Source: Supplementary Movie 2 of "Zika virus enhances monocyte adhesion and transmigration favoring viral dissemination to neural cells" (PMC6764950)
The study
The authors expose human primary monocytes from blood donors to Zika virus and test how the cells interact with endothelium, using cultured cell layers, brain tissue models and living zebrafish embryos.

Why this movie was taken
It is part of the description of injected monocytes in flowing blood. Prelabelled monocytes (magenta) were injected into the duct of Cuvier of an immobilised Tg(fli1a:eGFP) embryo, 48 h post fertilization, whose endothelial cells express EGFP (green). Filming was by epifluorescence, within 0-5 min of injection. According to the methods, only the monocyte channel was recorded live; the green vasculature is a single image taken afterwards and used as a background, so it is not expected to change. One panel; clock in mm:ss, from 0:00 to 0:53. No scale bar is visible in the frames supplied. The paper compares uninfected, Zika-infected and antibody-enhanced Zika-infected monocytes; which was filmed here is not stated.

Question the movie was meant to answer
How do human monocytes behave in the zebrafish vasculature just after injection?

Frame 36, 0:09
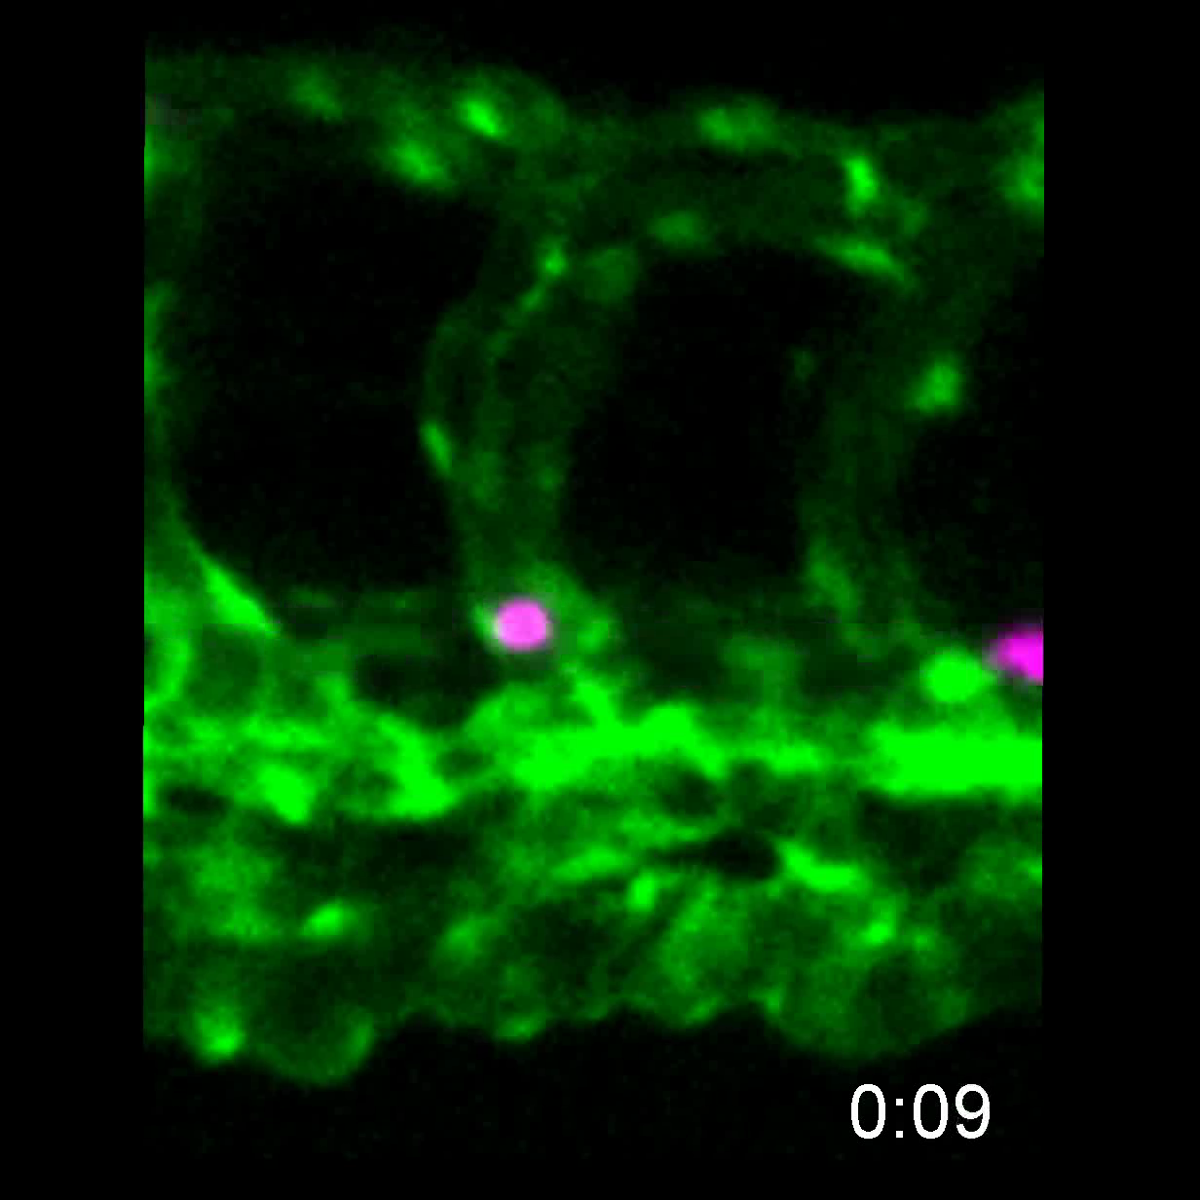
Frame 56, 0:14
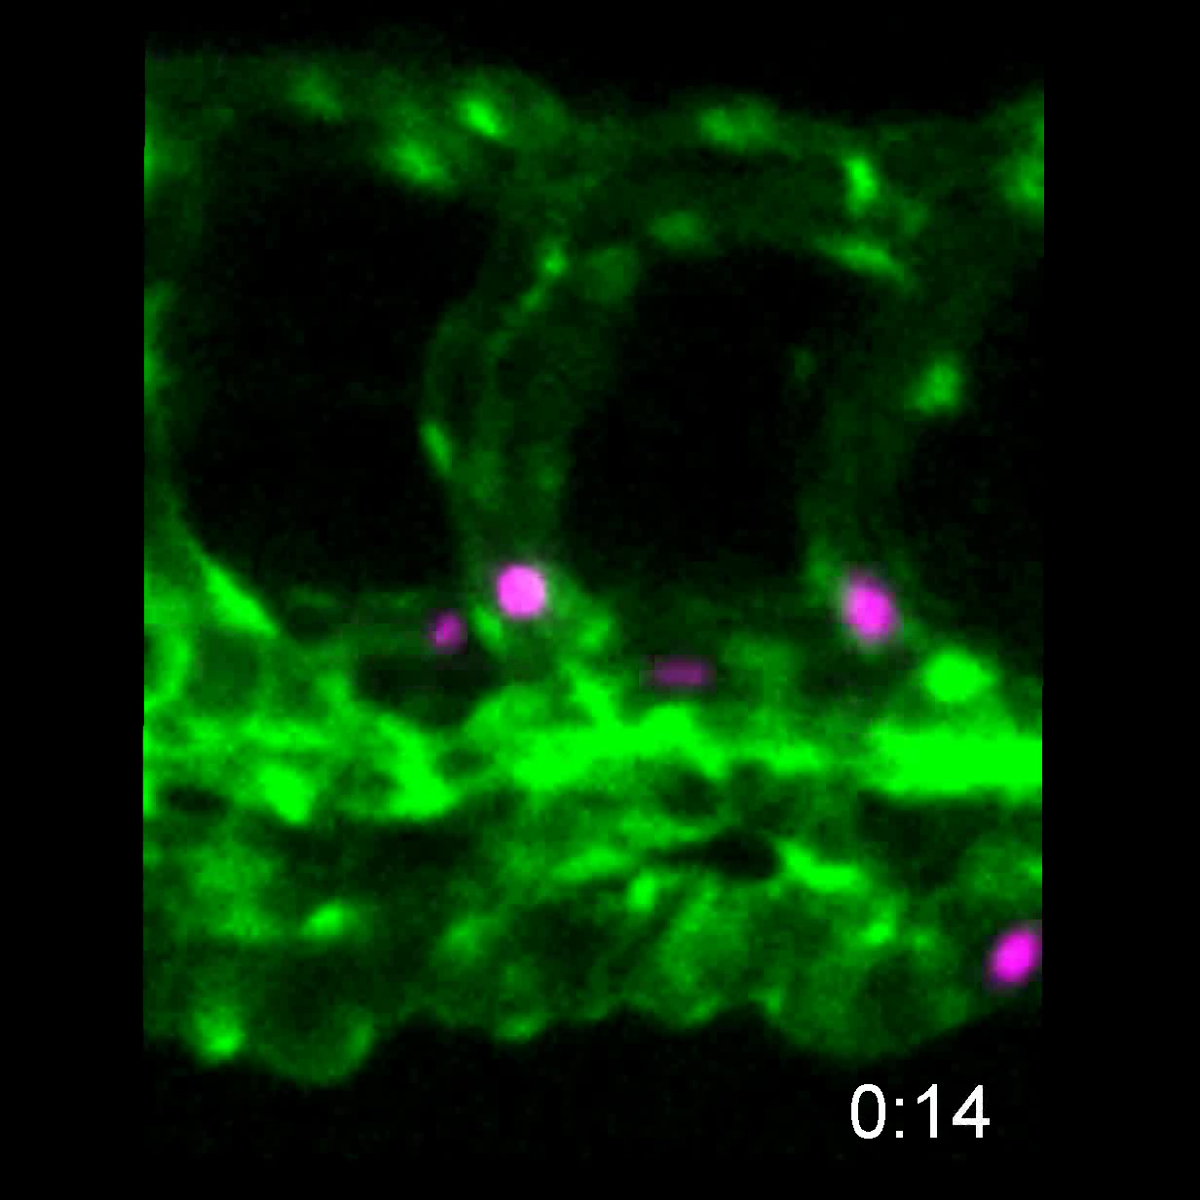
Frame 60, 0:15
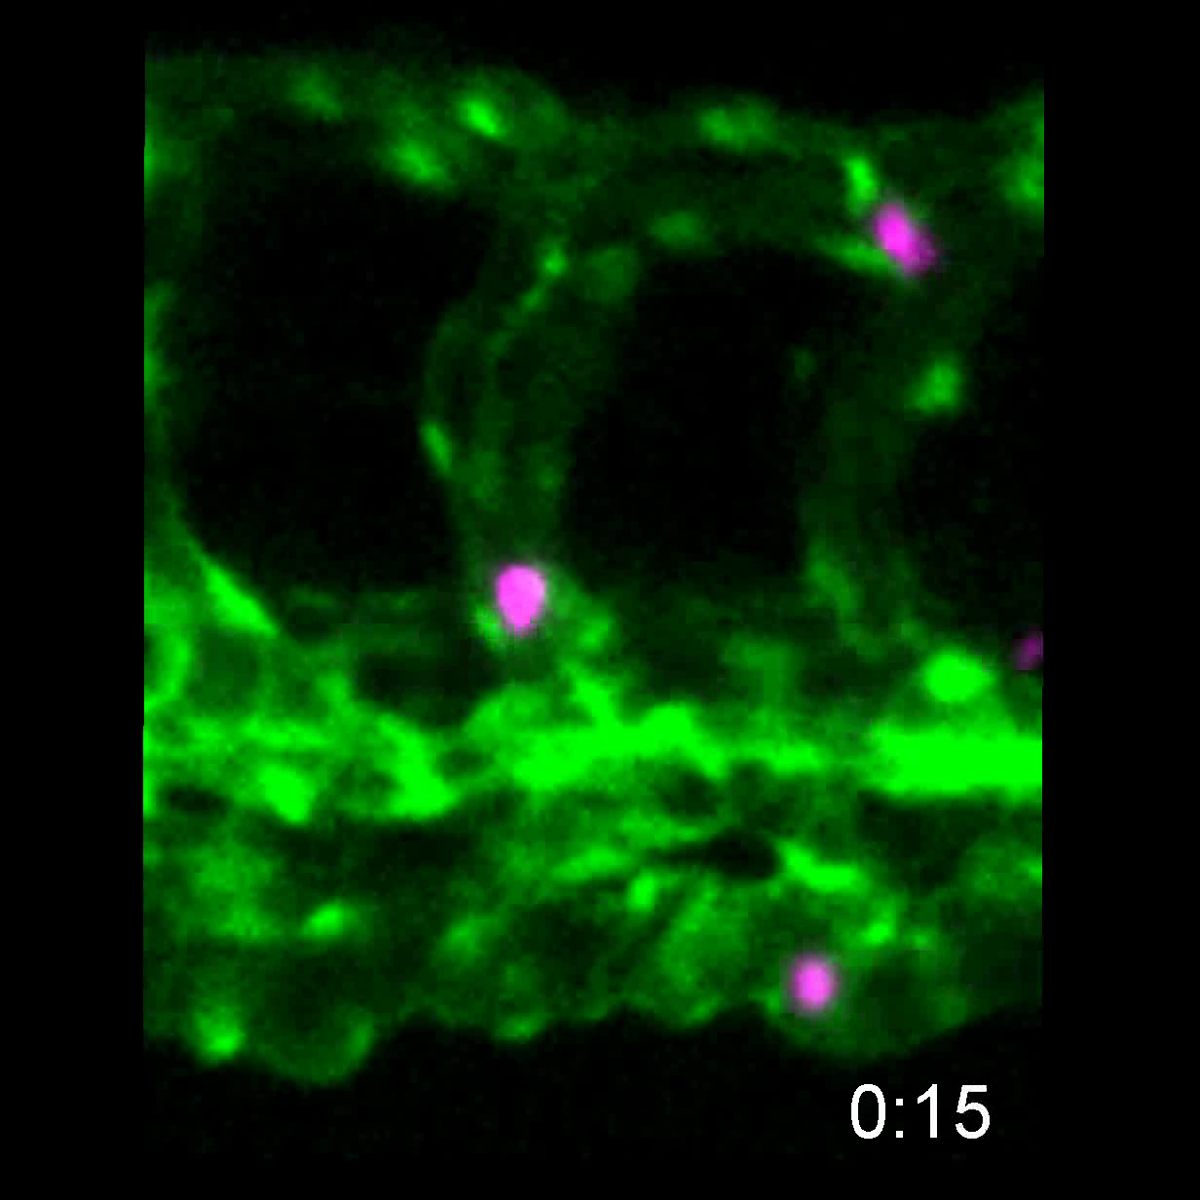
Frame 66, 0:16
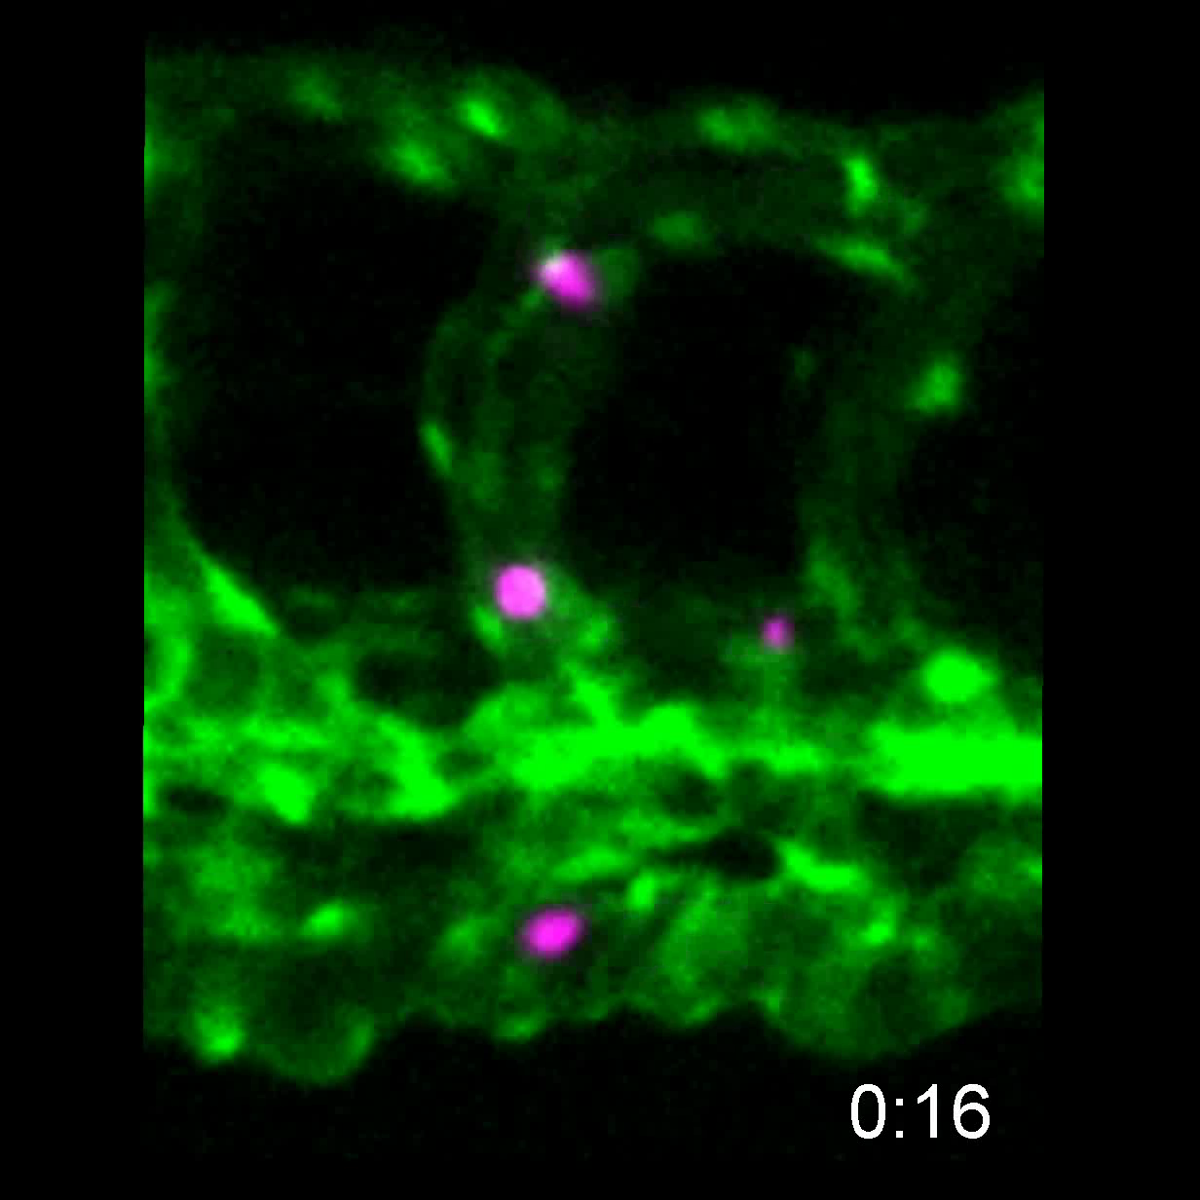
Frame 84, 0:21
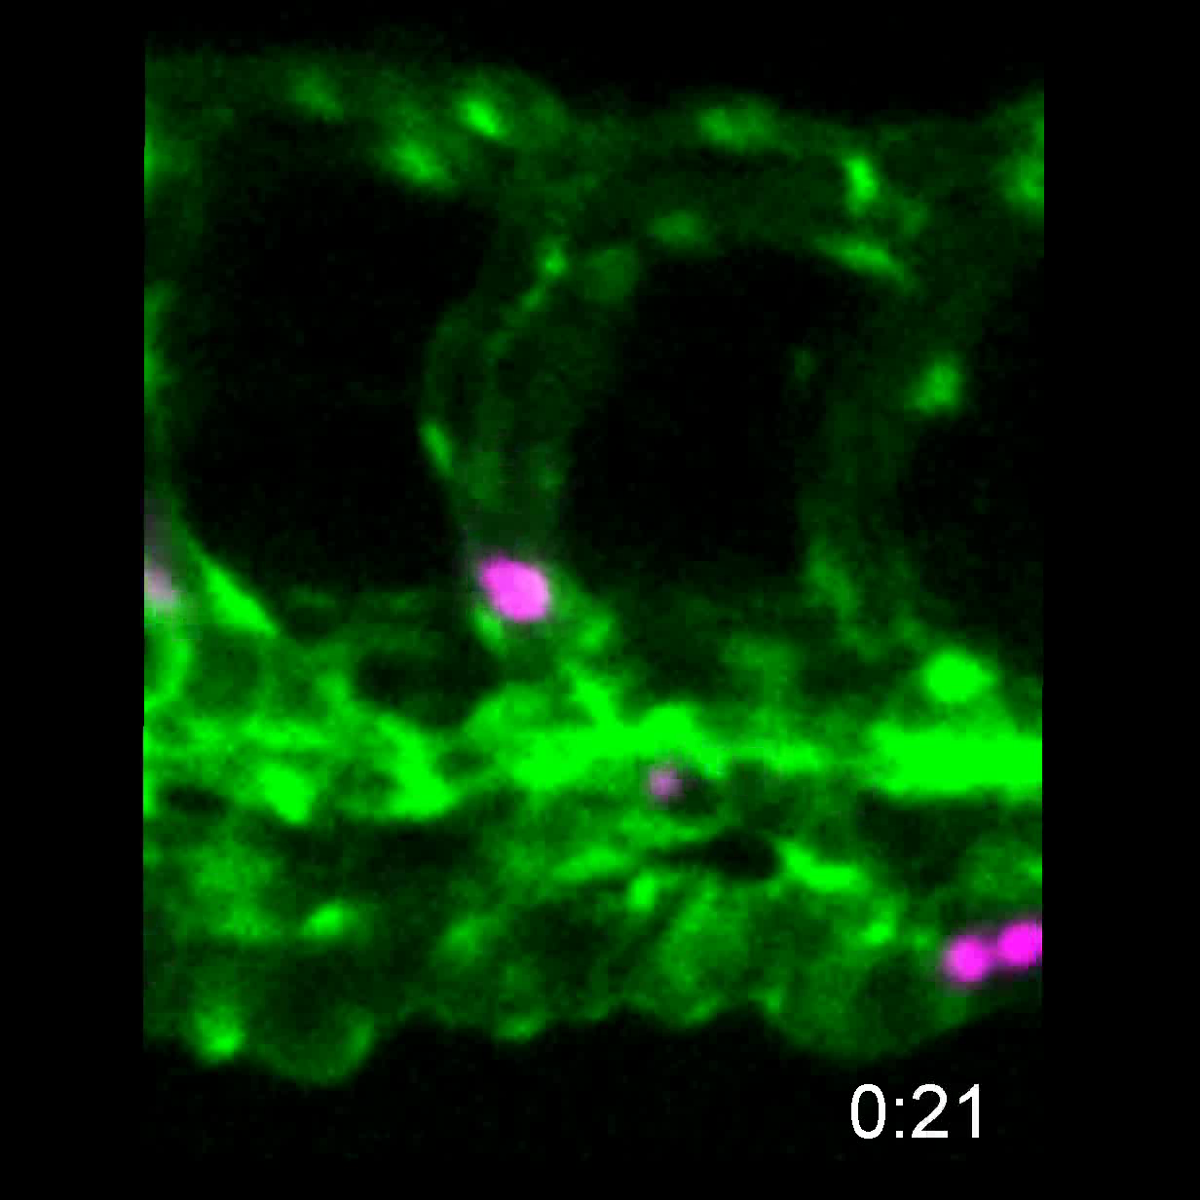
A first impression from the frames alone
One monocyte is apparently held, released and held again at consecutive branch points within 45 seconds. Frames show a round cell held from about 0:10, one of the overlapping pair leaving by 0:41, moving along the dorsal side of the artery and settling in the next vessel by about 0:47, without spreading. The cell that left is probably the original one, judged by size, brightness and shape (inference). Both stops are graded: the cell creeps the last few micrometres dorsally over one to a few seconds. Repetition at the same kind of site suggests a property of the branch mouth, or of this particular cell (large, stiff or activated), rather than chance contact.

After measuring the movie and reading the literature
Stuck monocyte breaks free, then lodges next door
In one zebrafish embryo, one injected human monocyte sat at the mouth of a small vessel for about 31 seconds, slid free, and within about 4 seconds stopped again inside the next small vessel, while a second, dimmer monocyte stayed behind at the first site.

What cannot be tested comes first: one fish, one movie, one cell that made the whole sequence, no depth, no live vessel wall and no known infection condition. The cause of each stop is inference.

What is seen is firm. One monocyte swept along the dorsal artery, turned into the mouth of the middle intersegmental vessel in about half a second and stayed, round, for about 31 s (frames 37-160). It left, moved stepwise along the dorsal wall, entered the next vessel tailward and stopped by frame 175, creeping about five half-scale pixels further and remaining to the end, at least 9 s.

Identity was the weak point, because a second cell overlapped the first for 21 s. The bright core of the held cell spans 376-399 px and that of the leaver at rest 375-398 px; the cell left behind never exceeds 372 px. Area and total signal separate them less well, and curve fits were unstable from saturation. Signal at the mouth is consistent with two cells throughout.

The second cell had its own tour: under the held cell, slow at the arterial wall, up the tailward vessel, along the dorsal vessel, a brief pause, then down the middle vessel to the same mouth (frames 39-77). Its traffic ran towards the artery, so the first hold was not simply a plug driven in by flow.

Is it the site or the cell? Of four entries from the artery into vessel bases, two held, both by the same cell; the other two cells passed up, one after slowing. That speaks for a property of this cell, and I raise that rival to 30%. Against it, the second cell later came to rest at the same mouth. A weak temporary hold at narrow bases remains the best account at about 55%. The idea that branch mouths in general catch cells is not established.

Before the second cell came, the first was steady to about a pixel; afterwards it drifted artery-ward until release. Pushing is possible, but the outlines overlap too much to lie in one plane, and left and right vessels may be superposed.

The paper shows this very cell as its 'stopping' example (Fig. 8a, matched by eye), ending about 1.5 s before release, and plots finite arrest lengths. I found no mention of the second stop. Transient attachment and release at zebrafish branches is known for mycobacterial clumps, and trapping in these vessels for a fungus. What is left is one measured monocyte case, and a caution (inference) that one cell can contribute more than one arrest.

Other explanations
(1) A property of this cell (size, stiffness, stickiness; possibly exposure to virus), about 30%: FOR, 2 of 2 arterial entries by cell 1 held, versus 0 of 2 by other cells; its core is larger or brighter. AGAINST, cell 2 later held too (>=34 s, to the end); core size mixes size, dye and focus; n = 1; condition unknown. It can coexist with the best explanation.
(2) Cell 2 pushing or changing flow helped release cell 1, about 25%: FOR, cell 1 was steady within about 1 px for 8 s before contact, then drifted about 5-6 px artery-ward over about 20 s. AGAINST, 21 s lag; n = 1; fitted centres 12-14 px apart in cells about 30 px wide mean they overlap in depth, so contact is not shown; saturated overlap fits are biased; the green still cannot test drift.
(3) Left and right ISVs superposed, the two cells in different vessels, about 40%: FOR, the middle vessel seems to show more than one wall line. Leaves cell 1's two stops intact, weakens (2).
(4) Identity swap, about 4%: AGAINST, core ranges do not overlap. FOR, tracks merge for 21 s.
(5) Drift, repeated frames or overlay fault, <3%: the dim speck stays within 1 px in 145-159.

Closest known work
Nearest opened: PMC12431238 (passages): in zebrafish brain, mycobacterial microcolonies attach preferentially at vessel bifurcations, block transiently, and all detach and re-enter circulation within minutes to about 3 h. Same: branch site, temporary hold, release. Left as new here: a human monocyte, trunk vessels, and the same object followed to a second stop in about 4 s.
PMC9022829 (opened, passages): single cryptococcal cells trapped almost exclusively in narrow ISVs and brain vessels. Same: ISV lodging. Differs: fungus, durable.
PMC8222393 (opened, passages): tumour cells injected the same way at 48 hpf; most stop at the arterio-venous junction. Differs: stable arrest.
PMC7411039 (opened, passages): human leukaemic and breast cancer cells tracked in zebrafish vessels. Differs: no stop-release-stop in passages read.
PMC6764950 (source, opened, passages): same cell shown as 'stopping', second stop not described.
PMC13197843 (not opened; search abstract): capillary bifurcations part tumour cell clusters in microfluidics.
PMC7013535 (not opened; search abstract): model of bond formation and rupture under flow.

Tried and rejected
Identity swap (rejected by core area). Total signal alone is a weaker identity test: the stayer's total ranges 103-148 and touches the held cell's 136-142, and its area is about the same (764 versus 769). Super-Gaussian fits of single cells were unstable because of saturation and did not give a clean match of held and leaver. Green shift test is uninformative, as green is a still. Heartbeat link to the steps: 4 frames/s too coarse. Automatic count of left-side traffic was swamped by the held cell's halo, so transits were counted from blob lists. Movie 1: no time axis. Test of random stop positions: too few stops.

